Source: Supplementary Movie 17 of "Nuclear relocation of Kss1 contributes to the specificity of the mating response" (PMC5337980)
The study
The author follows where Kss1 sits in living budding yeast (W303 background) before and after mating pheromone (α-factor), and tests whether its location matters for the response, using mutants and altered Kss1 alleles.

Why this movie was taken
It is one of four matched movies comparing normal Kss1 with an allele carrying two added nuclear localization sequences (2xNLS-Kss1), with or without the related kinase Fus3. This strain (yMS13) has 2xNLS-Kss1 and still has FUS3. Three panels show the same field: left, brightfield; middle (red), 2xNLS-Kss1 tagged with Cherry; right (yellow), qVenus made from the FIG1 promoter, a reporter of mating gene expression. Display ranges are stated as 100-1,500 for red and 100-10,000 for yellow. α-factor (1 µM) is added at time 0. The printed clock runs from -10 to +280 min over 30 frames, which fits about 10 min per frame. No scale bar is visible in the frames supplied.

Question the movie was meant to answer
How do cell shape, budding, the Kss1 signal and the FIG1 reporter behave over time in this strain around pheromone addition?

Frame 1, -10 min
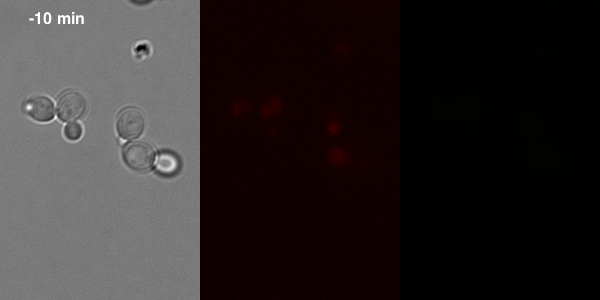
These are budding yeast, presumably haploid MATa cells since they are being tested with α-factor. From other work, α-factor binds the receptor Ste2, and the freed Gβγ drives a kinase cascade (Ste11, then Ste7) that activates two related MAP kinases, Fus3 and Kss1. Fus3 depends heavily on the scaffold Ste5. Active MAPKs relieve repression of the transcription factor Ste12, turning on mating genes such as FIG1 (PMC5916086), while Fus3 acting through Far1 supports G1 arrest and polarized growth into a mating projection. Unphosphorylated Kss1 can also bind Ste12 and help repress it, so its place in the nucleus matters. Here two added import signals bias Kss1 toward the nucleus, with Fus3 still present, to test whether that bias alters the response.

Ten minutes before pheromone, the cells look vegetative: they are round to oval and sit in two small clusters. The left cluster carries one clear bud and a tiny out-of-focus body at its outer end; the right pair has a speck at its junction and a larger attached cell lying out of focus. None has a projection. 2xNLS-Kss1 is concentrated in compact patches smaller than the cell bodies, consistent with nuclei, though no nuclear marker confirms this. The FIG1 reporter is essentially dark, so the mating programme has little basal output on this display range.

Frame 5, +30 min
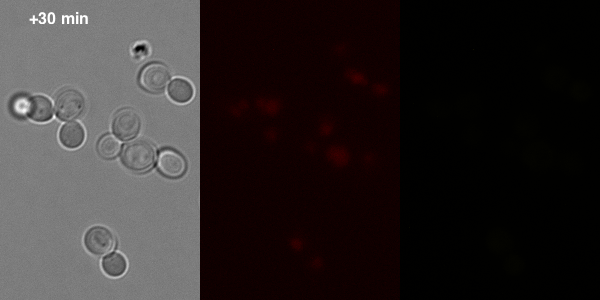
The cells are finishing division cycles they had probably already begun, while the mating programme is only starting to show. The tiny bud at the junction of the right-hand pair enlarges steadily through +30, the left cluster's lower bud fills out mostly by +10, and the out-of-focus body at that cluster's outer end also swells, so it is probably a bud too. From other work, α-factor acts through Far1 to block G1 cells before Start, so cells past Start complete the cycle first. In the lower pair, which arrived by 0 min, the bud gains its own compact 2xNLS-Kss1 patch by +20, as expected if a nucleus has entered it. The other new pair also drifted in rather than arising by division.

2xNLS-Kss1 stays concentrated in patches, with no obvious pheromone-driven loss. FIG1 reporter is just detectable in several cells at +30. This fits a late mating gene: in other work with the same 1 µM dose, MAPKs are active within minutes but FIG1 output follows about 30 min later (PMC5916086). qVenus maturation would add to the delay. No projections are visible yet.

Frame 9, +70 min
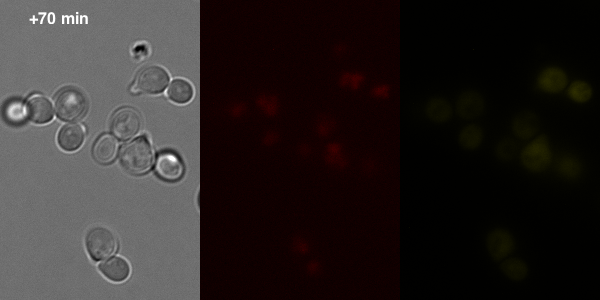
The mating programme is now running in both its outputs, transcription and polarized growth. qVenus from FIG1 climbs in essentially every cell, soonest and strongest in the upper pair, as expected if active MAPK has released Ste12 from repression; because the reporter accumulates, its brightness reports past output more than the current rate.

The larger cell of the upper pair forms a corner by +40 min that sharpens into a narrow projection by +70, and the large central cell grows a pointed tip from about +50. Both cells of the lower pair sharpen toward their shared junction by +60 to +70. From other work, Gβγ–Far1 recruits Cdc42 activators, focusing actin and secretion at one site. Two left-cluster cells show slight bumps at +70, perhaps early projections. That cluster's largest cell gains a refractile spot in its middle from about +50, which could be a tip growing along the viewing axis. The upper pair's smaller cell is bright yet still round in this plane, so expression can precede visible shaping.

No clear new buds appear, consistent with G1 arrest. 2xNLS-Kss1 remains in nucleus-like patches, so retained nuclear Kss1 does not prevent induction here, though comparison strains must show whether it alters its strength.

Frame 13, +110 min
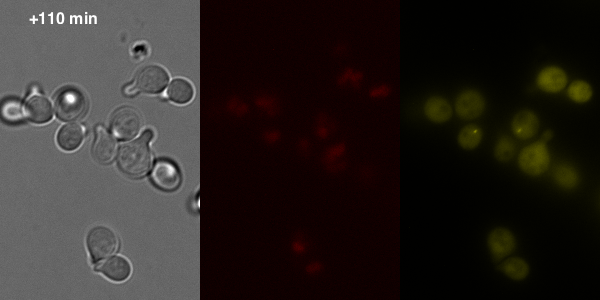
The mating response is spreading from early responders to most of the field, with growth concentrated at one site per shaped cell. The upper pair's larger cell extends its projection into a blunt finger, and the large central cell's tip becomes a narrow-necked knob filled with qVenus; a bud remains possible, but its growth from a pointed tip favours a projection. The small central cell and a left-cluster cell form outgrowths by about +80 to +90, while the lower cell of that cluster keeps only a small nub. The lower pair's points, already started, extend and converge beside their junction. In other work, cells in saturating uniform pheromone place the projection at the presumptive bud site by default (PMC3718343), so bud-site landmarks probably guide these tips.

FIG1-driven qVenus rises steadily in all cells, narrowing the upper pair's lead, so Ste12-driven output has probably persisted. Several bright cells still look round, but not all are necessarily unpolarized: the left cluster's largest cell keeps its sharp refractile spot, and the round cell above the large central cell gains one near its lower edge by +90. Either could be a projection seen end-on. 2xNLS-Kss1 stays in nucleus-like patches, with none visible in projections.

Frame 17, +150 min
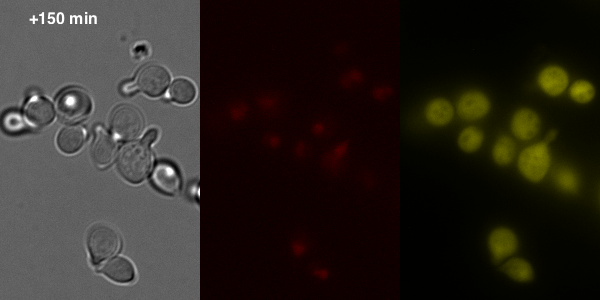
The arrested cells keep transcribing the mating programme and adding mass, while most existing projections extend little. FIG1-driven qVenus rises gradually in every cell, including round ones, so synthesis probably still outpaces loss. The large central cell enlarges and its knob lengthens slightly into a slender finger without a distinct second 2xNLS-Kss1 patch, which strengthens the case for a projection over a bud. The upper pair's projection also extends modestly.

Growth is starting at new places. The lower pair's lower cell elongates away from the junction from about +130 and its far end tapers, possibly because polarity has moved to a second site, as can happen during prolonged α-factor exposure. The left cluster's largest cell broadens on the side facing the central cells from about +140, and the out-of-focus cell attached to the large central cell comes to a point by +150.

The lower cell's Kss1 patch shifts toward its tapering end, and the large central cell's patch points toward its projection base. In other work, microtubules draw the nucleus toward the mating tip, a plausible cause here. Kss1 otherwise stays nucleus-like, and no clear new buds appear, consistent with continued G1 arrest.

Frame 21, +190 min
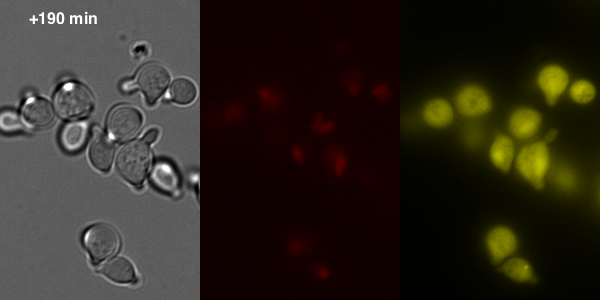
The arrested cells are abandoning their first growth sites and starting second projections. The upper pair's larger cell develops a point by about +160 min, away from its original finger, and this becomes a short, qVenus-filled protrusion by +190. The large central cell tapers opposite its first finger, then forms a small nub there by +190, while the small central cell also narrows at its far end. The lower pair joins in: its lower cell's far tip becomes a small knob, strengthening the earlier suggestion of a polarity switch, and its upper cell bulges away from the junction from about +170. Because the old fingers barely lengthen, growth has probably been redirected to new Cdc42 sites. In other work, cells in gradients with more than 50 nM α-factor likewise abandon a first projection and form a second (PMC2586657). Buds after escape from arrest are possible, but the pointed onset argues against this.

The large central cell's 2xNLS-Kss1 patch flips from the old projection base toward the new tip between +180 and +190, consistent with nuclear repositioning. FIG1-driven qVenus keeps rising; the left cluster's lower cell dims only as it tilts out of focus.

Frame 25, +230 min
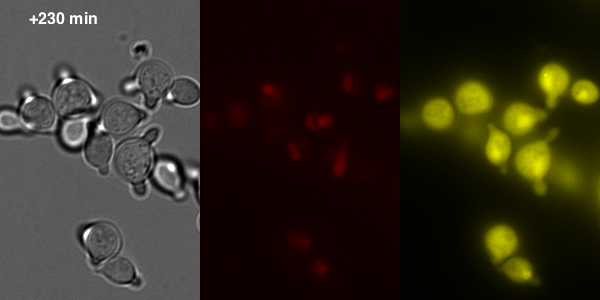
The pheromone-arrested cells are still building second projections, and the round cell above the large central cell now shapes in the focal plane. It bulges at one side by +190 to +200 min, tapers by +210 and carries a narrow tip by +230. Because a refractile spot had marked its other side since about +90, this may be its second site rather than a late first one. The left cluster's largest cell supports that reading: its central spot shifts outward and is a knob at the cell edge by +210 to +220. The late-shaping cell's 2xNLS-Kss1 signal forms a ring extended toward the new tip, perhaps a nucleus indented by a vacuole and pulled toward the growth site.

The upper pair's larger cell lengthens its second projection into a finger, and the small central cell extends a thin stalk opposite its first. The large central cell's nub becomes a necked knob by +210, then enlarges little, with no distinct Kss1 patch inside, which still favours a projection. Its main patch stretches toward that neck.

qVenus keeps rising, consistent with sustained Ste12 output. Nuclear Kss1 contrast has roughly doubled since the first hour, averaged over nine cells. The qVenus-filled knob shows very little Cherry signal, so spillover explains little of this; accumulation or nuclear compaction is likelier.

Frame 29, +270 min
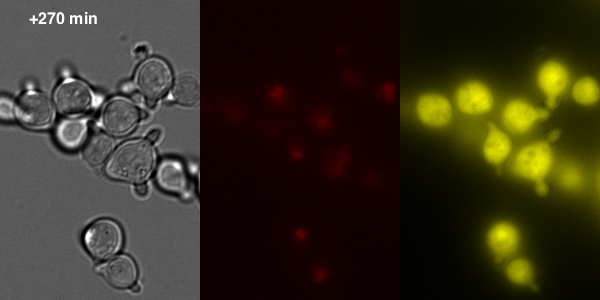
The large central cell now appears to be moving polarized growth to a third site, which would extend the serial projections seen earlier. It bulges on the side facing away from both existing outgrowths by about +250 min and tapers to a broad corner there by +270, while its first finger and its necked knob barely enlarge. The knob's stalled growth further favours a projection over a bud. The left cluster's largest cell also pushes its broadened side out into an out-of-focus tip by about +250.

As the bulge appears, the large central cell's 2xNLS-Kss1 patch swings from pointing at the knob to a crescent reaching toward the new side, probably because the nucleus is being repositioned. The lower pair's upper cell does something similar: its patch leaves the old projection base and lies at the far side by +250. By +270 the large central cell's patch is broad and dim, which a focus change could explain, so it is not evidence of Kss1 export.

The late-shaping cell keeps its short projection, and its Kss1 ring condenses into a compact patch, so the ring was a temporary nuclear shape or view. Summed FIG1-driven qVenus grows by about 30% between +230 and +270, still consistent with sustained Ste12 output; small dim areas in the large cell are probably vacuoles. No clear new buds appear.

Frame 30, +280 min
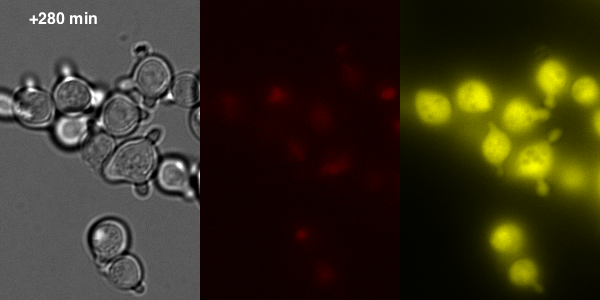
The large central cell commits further to its third growth site. The broad corner seen at +270 min becomes a blunt, drawn-out point, while its first finger and necked knob hardly change. Cdc42-directed secretion has therefore probably settled there, although no narrow projection has formed yet. This cell's 2xNLS-Kss1 signal is again a distinct, elongated patch, with its long axis toward the new point, so the dim patch at +270 was probably a change in focus or nuclear orientation rather than loss from the nucleus. Several other Kss1 patches have faded since +260, while the upper pair's smaller cell keeps a sharp one. Cell outlines blur at the same time, so focus drift is the likeliest cause, though these frames alone cannot exclude a little export.

FIG1-driven qVenus still accumulates: the field total climbs about as fast in this last step as in those before, so output shows no sign of levelling off. No clear new buds appear. With Fus3 present, nuclear-biased Kss1 has thus allowed strong reporter induction, apparent arrest and repeated polarization through 280 min; whether it changes their strength or timing requires the matched strains.

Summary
In haploid yeast, α-factor activates a kinase cascade ending in Fus3 and Kss1; from other work, these free Ste12 to switch on mating genes (PMC5916086), while Far1 supports G1 arrest and focuses Cdc42-driven growth. At -10 min, the cells are round or budding, 2xNLS-Kss1 lies in nucleus-like patches, and the FIG1 reporter is dark. Existing buds enlarge through about +30 min, when qVenus is first detectable, and no clear new buds follow, consistent with arrest. The upper pair's larger cell corners by +40 and has a narrow projection by +70, when the lower pair is also pointed; other cells follow by about +110. FIG1-driven qVenus accumulates in every cell in focus and is still rising at +280. From about +130 to +230, most shaped cells leave their first projections and begin second ones, and the round cell above the large central cell forms an in-plane tip only from about +200. The large central cell starts a third site at about +250, which is a blunt point by +280. Nuclear Kss1 contrast roughly doubles between the first hour and +230.

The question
Largely, for this strain. Cells begin round or budding with a dark reporter (-10); reporter induction and early projections are evident by +70, fingers by +150, and second projections by +230. Reporter signal is high and rising at +280. 2xNLS-Kss1 stays in nucleus-like patches that change shape and position; several fade after +260 as focus drifts, and without a nuclear marker small export cannot be ruled out. Arrest is inferred from the lack of clear new buds in a few cells. In the matched movies, on the same display ranges, cells with normal Kss1 and FUS3 also make serial projections, with a reporter about 0.8 times as bright at +230. Both fus3Δ movies show new buds past +100 min, few clear projections and a reporter a third to a half as bright. So nuclear-biased Kss1 does not prevent the response with Fus3 present, and losing Fus3 has the larger effect. One field of few cells per strain cannot settle whether the bias changes strength or timing.

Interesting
1. Growth sites switch in series: the large central cell uses three by +280. Cells with normal Kss1 do this too, so the added import signals are not needed. Without a partner or gradient, Cdc42 polarity may periodically relocate. I am fairly confident of the switching, less so of the cause. Imaging Cdc42-GTP and Spa2, with a septin and budding marker to exclude buds, would test it.

2. Transcription and shaping may separate: the upper pair's smaller cell is bright by +70 yet stays round in the focal plane. The late-shaping cell is weaker evidence, because a refractile spot from about +90 may be an earlier tip seen end-on; such a spot in the left cluster's largest cell later resolves as a knob at its edge. Confidence is low to moderate. Z-stacks, a Whi5 marker and dose series would help.

3. The large central cell's Kss1 patch points at the old projection at +150, the second by +190 to +230, and the third side by +280. Both lower-pair cells' patches also move toward their second sites. The nucleus probably follows the active site. Confidence is moderate from three cells; a nuclear marker with nocodazole or *kar3*Δ would test microtubule pulling.

